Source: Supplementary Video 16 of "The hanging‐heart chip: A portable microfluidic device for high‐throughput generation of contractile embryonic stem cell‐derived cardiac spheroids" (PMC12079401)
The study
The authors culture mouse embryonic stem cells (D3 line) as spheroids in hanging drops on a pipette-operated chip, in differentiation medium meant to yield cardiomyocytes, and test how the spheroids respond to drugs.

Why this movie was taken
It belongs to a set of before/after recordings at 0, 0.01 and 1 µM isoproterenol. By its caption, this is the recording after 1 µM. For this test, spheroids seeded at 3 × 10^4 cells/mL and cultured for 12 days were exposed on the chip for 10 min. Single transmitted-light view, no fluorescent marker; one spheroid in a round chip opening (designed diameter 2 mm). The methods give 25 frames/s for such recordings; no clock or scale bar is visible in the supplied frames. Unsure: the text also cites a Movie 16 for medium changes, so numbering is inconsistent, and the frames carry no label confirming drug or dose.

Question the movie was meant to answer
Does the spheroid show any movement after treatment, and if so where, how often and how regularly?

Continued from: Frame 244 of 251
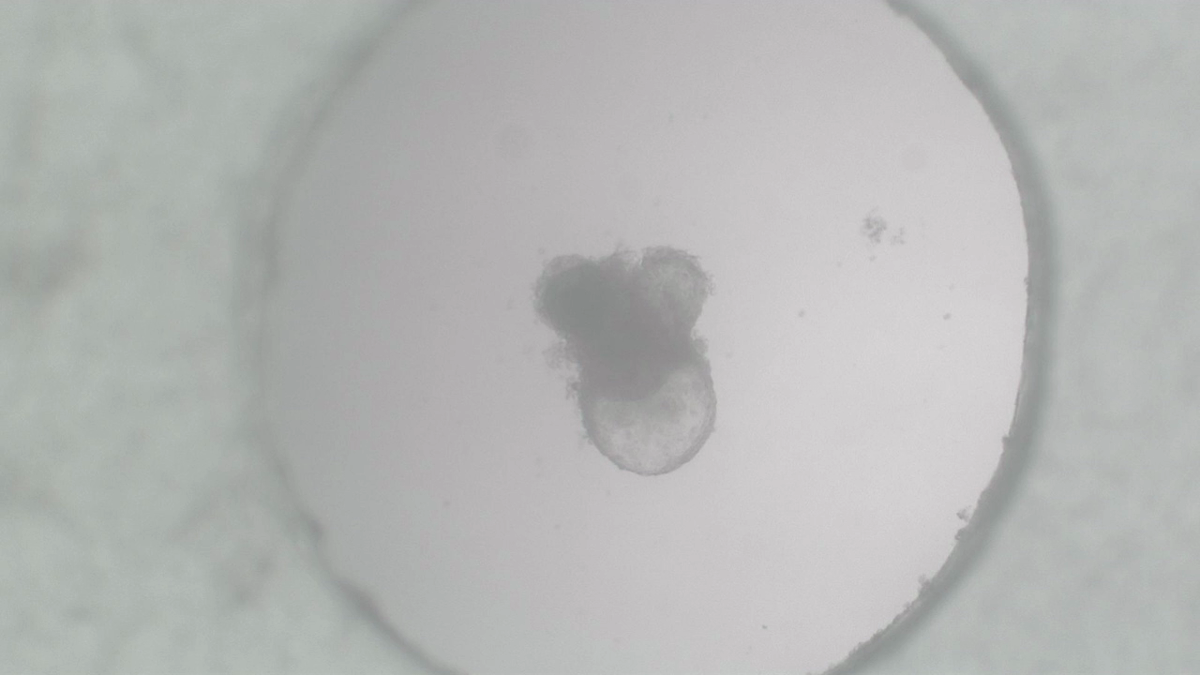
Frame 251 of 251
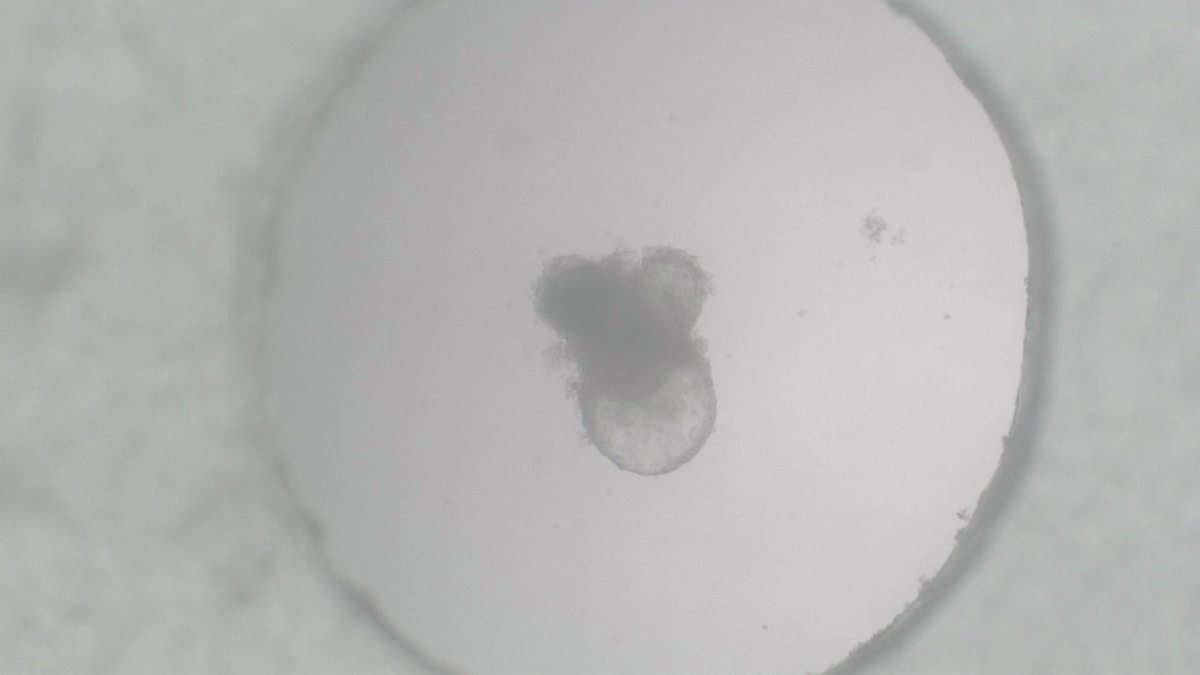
The embryoid body ends the recording in diastole. Over this last 0.28 s (at the stated 25 frames/s), the neck flank, small lobe and cyst rim hold their resting positions. About 1.6 s have passed since the fifth beat began, so at a cycle of about 1.9 s no sixth beat was yet due; this stillness is the normal rest between beats.

In 10 s, the tissue beat five times, at intervals of 1.4, 2.0, 1.9 and 1.9 s, an average of about 0.55 per second or 33 per minute. Each beat moved the same walls by about 2 to 3 µm, most strongly beside the neck of the large lobe. Working, coupled, probably cardiac muscle is therefore present, pacing slowly but, after the first interval, regularly. Calcium imaging could locate the pacing cells, and troponin staining could confirm cardiomyocytes near the neck. This recording alone cannot show whether isoproterenol raised, lowered or left the rate unchanged.

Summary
In 12-day differentiation culture, the stem cells have built an embryoid body with a dense, ragged-edged mass, a large translucent lobe that is probably a fluid-filled cyst, and a smaller pale lobe. It contains working, probably cardiac, muscle. Over about 10 s (251 frames at the stated 25 frames/s), the tissue beats five times, peaking near frames 31, 66, 117, 166 and 213 (about 1.2, 2.6, 4.6, 6.6 and 8.5 s).

In each beat, the flank of the large lobe beside its neck is pulled inward by about 2 to 3 µm, the small lobe is drawn toward the dense mass by about 1 to 1.6 µm, and both recoil. Shortening is fast, recoil slower, and the whole event lasts roughly 0.25 to 0.3 s, as expected when calcium release is abrupt and re-uptake slower. The body as a whole and the loose debris stay put, so the force arises inside the tissue. Between beats, the tissue returns fully to its resting outline.

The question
Yes, the spheroid moves after the stated treatment. Where: most strongly at the neck flank of the large lobe, on the side away from the small lobe, with weaker movement of the small lobe and the lower wall of the large one. How often: about 0.55 beats per second (33 per minute). How regularly: the first interval is 1.4 s, then 2.0, 1.9 and 1.9 s, so the rhythm is steady after one shorter cycle. Beats after the first are nearly equal in size. Shading at the overlap of dense mass and large lobe largely follows the brightness of the medium and is not a separate movement.

The drug effect remains open, because the recordings do not pair as captioned. The one captioned as before 1 µM shows a differently shaped, two-part body, beating near 2.1 per second with barely resolvable movement. The one captioned as before 0.01 µM shows what looks like this same three-lobed body in the same opening, beating regularly at about 2.0 per second with wall movement two to three times as large. Captions may have been exchanged. If both recordings are of one body, its rate differs nearly fourfold between them, but which came first, and at which dose, cannot be settled. The 0 µM pair keeps about 1.3 per second before and after.

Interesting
First, the pace is slow for β-adrenergic stimulation. Older embryoid bodies from a D3-derived line went from about 3.9 to 5.7 beats per second with 1 µM isoproterenol (PMC3732289). A wrong caption, cooling, receptor desensitization or loss of pacemaker drive could explain the difference. Confidence that the rate is low is high; confidence in any cause is low. Repeating the recording with temperature logged, the same body filmed before and after, and a β-blocker would separate them.

Second, the place that moves most need not be the place that contracts. The two lobes move together while the far cyst wall hardly moves, which suggests muscle near the neck tugging on compliant walls. Confidence is moderate. Calcium imaging with troponin staining would test this.

Third, the translucent lobes suggest that cells have formed lumens and filled them with fluid. I am fairly confident that they are cavities, less so of their lining. In other cystic embryoid bodies, the endoderm resembles embryonic definitive rather than yolk-sac endoderm (PMC4454777), and such endoderm could support heart formation beside it. Optical sections stained for SOX17, FOXA2 and laminin would test this.

